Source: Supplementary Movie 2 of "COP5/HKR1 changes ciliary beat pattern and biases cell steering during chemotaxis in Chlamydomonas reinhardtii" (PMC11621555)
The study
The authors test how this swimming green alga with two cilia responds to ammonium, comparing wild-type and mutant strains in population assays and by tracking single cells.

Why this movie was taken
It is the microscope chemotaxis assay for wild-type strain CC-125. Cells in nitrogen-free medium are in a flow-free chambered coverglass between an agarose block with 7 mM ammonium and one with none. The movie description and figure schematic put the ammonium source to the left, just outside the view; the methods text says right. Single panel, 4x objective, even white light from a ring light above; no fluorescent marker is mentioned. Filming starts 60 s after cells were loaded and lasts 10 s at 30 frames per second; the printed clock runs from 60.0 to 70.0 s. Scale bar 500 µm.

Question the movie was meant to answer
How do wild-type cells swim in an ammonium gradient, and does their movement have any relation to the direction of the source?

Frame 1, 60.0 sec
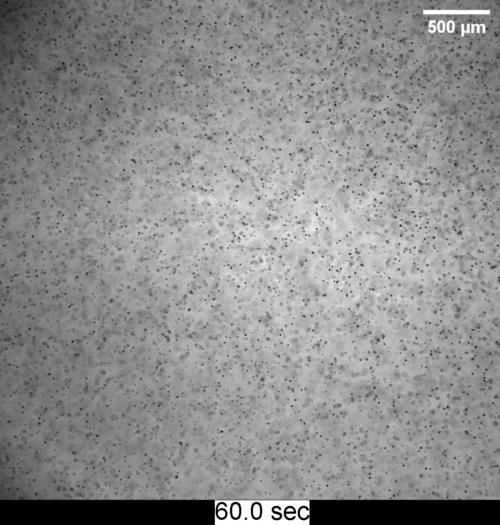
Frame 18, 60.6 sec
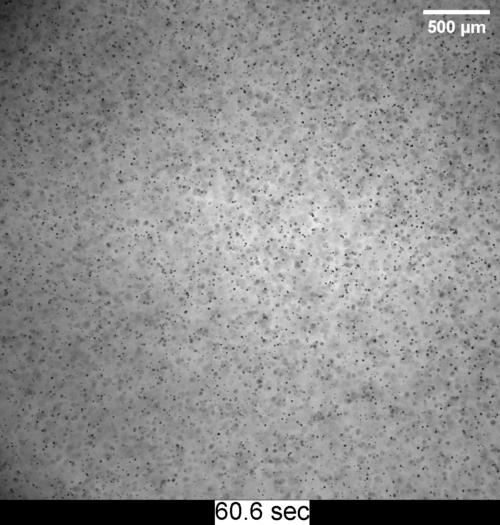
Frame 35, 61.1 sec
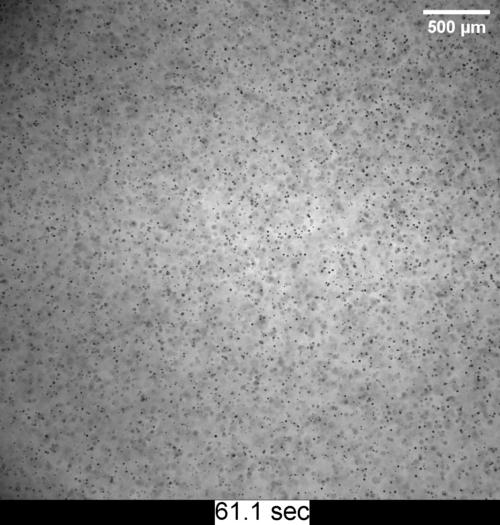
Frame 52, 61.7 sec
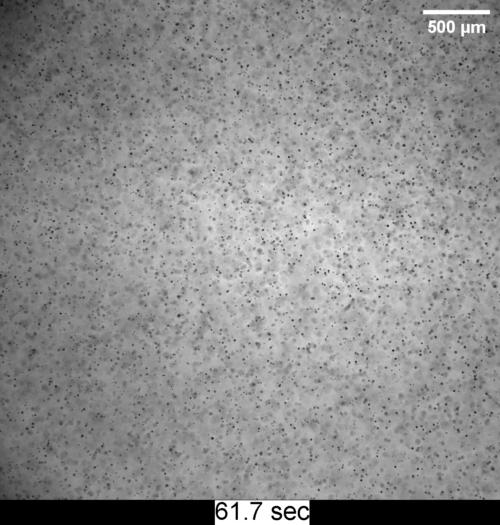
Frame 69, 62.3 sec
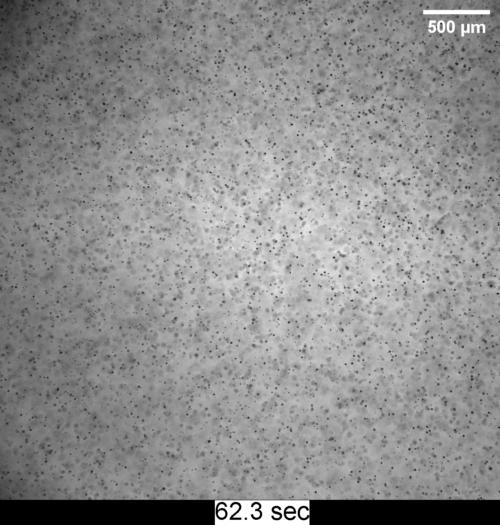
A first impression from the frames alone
Swimmers head away from the presumed ammonium side while the current carries them toward it, and their lag hardly changes as the current strengthens. The tracking in the notes gives 36% of swimmers within 45° of directly away and 14% within 45° of the left-hand source (25% each if random). The swimmers lag the carried cells by about 30 µm/s when the current is 42 µm/s (63.3 s) and by about 28 µm/s when it is 64 µm/s (66.8 s). Swimmers sitting in slower fluid, rheotaxis, or shear tilting bottom-heavy cells (gyrotaxis) should each make the lag or the headings scale with the current, although a delay of several seconds could hide gyrotaxis. A nearly constant lag fits a preference set by the cells (inference). Its sign means repulsion if the block is on the left and attraction if it is on the right, so the conflict between the source descriptions decides the biological meaning. One caution is that sourceward swimmers move fastest in the field and are the easiest for tracking to lose.

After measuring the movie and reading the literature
Algae head rightward while a current carries them left
In one ten-second film of a chemotaxis test described as flow-free, a current carries all the algae toward the stated ammonium side, while the cells that swim point more often to the lower right (3,566 of 9,693 track segments rightward, 1,369 leftward), for a reason this film cannot show.

What cannot be tested comes first. No film with blocks swapped or absent, in the dark, or with a phototaxis mutant was supplied, so the cause of the heading bias is unknown, and everything below describes one ten-second film.

The film is meant to show wild-type Chlamydomonas swimming up an ammonium gradient in still fluid. The fluid moves. About 56% of tracked segments travel within 40 µm/s of one velocity that changes together across the field, from about 46 to 80 µm/s leftward. Most of these are cells that are simply carried.

The first reader's observation holds. With local current removed, swimmers fill a disc about 100-130 µm/s in radius around the carried cells' velocity, denser on one side: of 9,693 segments, 3,566 head within 45° of right and 1,369 within 45° of left, with right ahead in 15 of 15 time windows and 16 of 16 field blocks. The horizontal lag stays at 20-29 µm/s while the current nearly doubles.

Losing fast leftward swimmers does not explain it: injected isotropic swimmers were recovered about equally both ways, though with stray components of up to 8 µm/s, and a Fourier spectrum without tracking shows the same asymmetry. Nor does slower fluid: the swimmers' disc is centred on the carried cells to within 3 µm/s, and carried cells of different sharpness move alike.

Two corrections. The preferred heading is diagonal, 30-40° below rightward, so 'away from the source' is one component. And the downward part weakens over the film, so only the horizontal lag is constant. The heading and the upstream direction turned in opposite senses, which argues against the present current as cause, but weak dependences on local flow remain.

The bias does not fade across 3.7 mm, which is hard to reconcile with one minute of ammonium diffusion. I infer a field-wide cue, most plausibly uneven light (about 50%). Ammonium attraction with a right-hand block, or repulsion with a left-hand one, keeps about 25% together.

The source's Fig. 5B plots 725 source-ward and 97 sink-ward tracks, with no flow correction described. In this film, tracks of at least 4 s give 989 and 38 in the laboratory frame, of which 849 and 0 are carried cells; swimmers alone give 88 and 38, and 31 and 113 with flow removed. Whether this film fed Fig. 5B is not stated. The migration visible here is mainly transport by current; I claim nothing for other replicates or the mutant. I found no report of this in the passages read. Drift hiding headings is a familiar confound, hence a moderate score.

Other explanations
Slower fluid at the swimmers' depth: <3%. Rejected by the co-centred disc, by passive velocities equal within 3 µm/s over sharpness quartiles (sharpness is only a rough depth proxy), and by the sign of the regression on vx (+0.19 ± 0.08).
Tracking loss of fast leftward swimmers: <3%. Injection and Fourier tests.
Rheotaxis or gyrotaxis from the present flow: about 12%. Flat horizontal lag and opposite rotation speak against; the weakening downward component and a 2-2.4 SE dependence on local flow leave some room, true shear was not measured, and a delayed response is possible.
Attraction to ammonium with the block on the RIGHT (main Methods): about 15%. Fits the sign; against are the 30-40° offset, the lack of decay across the field, and Fig. 5A, legend and supplement all saying left.
Repulsion from ammonium with the block on the LEFT: about 10%. Same objections, and ammonium is described as an attractant.
Alignment left from loading: about 3%; headings wander (SD 27° per 0.67 s, 4% large turns).
Other (heat, dissolved gas): about 5%.

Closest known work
Nearest: PMC11621555 (source; opened). Same movie; reports laboratory-frame migration to the source. Left as new: the current, and the swimmers' opposing, diagonal heading excess within it.
PMC10319813 (opened by keyword): same group, collective ammonium migration in a Petri dish; returned passages contain no bulk-current or relative-heading analysis.
PMC7006616 (opened by keyword): TrackMate directionality of Chlamydomonas; uniform in plain TAP, light-induced bias. Same kind of measurement; no ammonium gradient or current in the passages read.
PMC7619487 (opened by keyword): headings follow an intensity-weighted mean of light directions; supports the light explanation, but with controlled beams and no chemical gradient.
PMC9586295, PMC4823988 (search openings only): algae in flow, gyrotaxis or patchiness; not this observation.

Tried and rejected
Cross-correlation at 1-frame lag was jittery, so longer lags and tracks were used. A convergence point fitted no better than a uniform direction (0.308 vs 0.306). Active steering (-1.6 ± 0.8° per 0.67 s) and rarer big turns along the preferred heading (1.4 ± 0.6 percentage points) were only about 2 SE, so the mechanism is undecided. Long passive tracks with flow removed lean slightly left (293 vs 251 within 45°), a residual of the flow fit too small to make the swimmer excess. The bias is stronger in the lower field (away 0.32-0.34 in the top two fifths, 0.40-0.41 in the bottom two), cause unknown. Injected cells were not re-compressed, so their 44% recovery is only a guide.

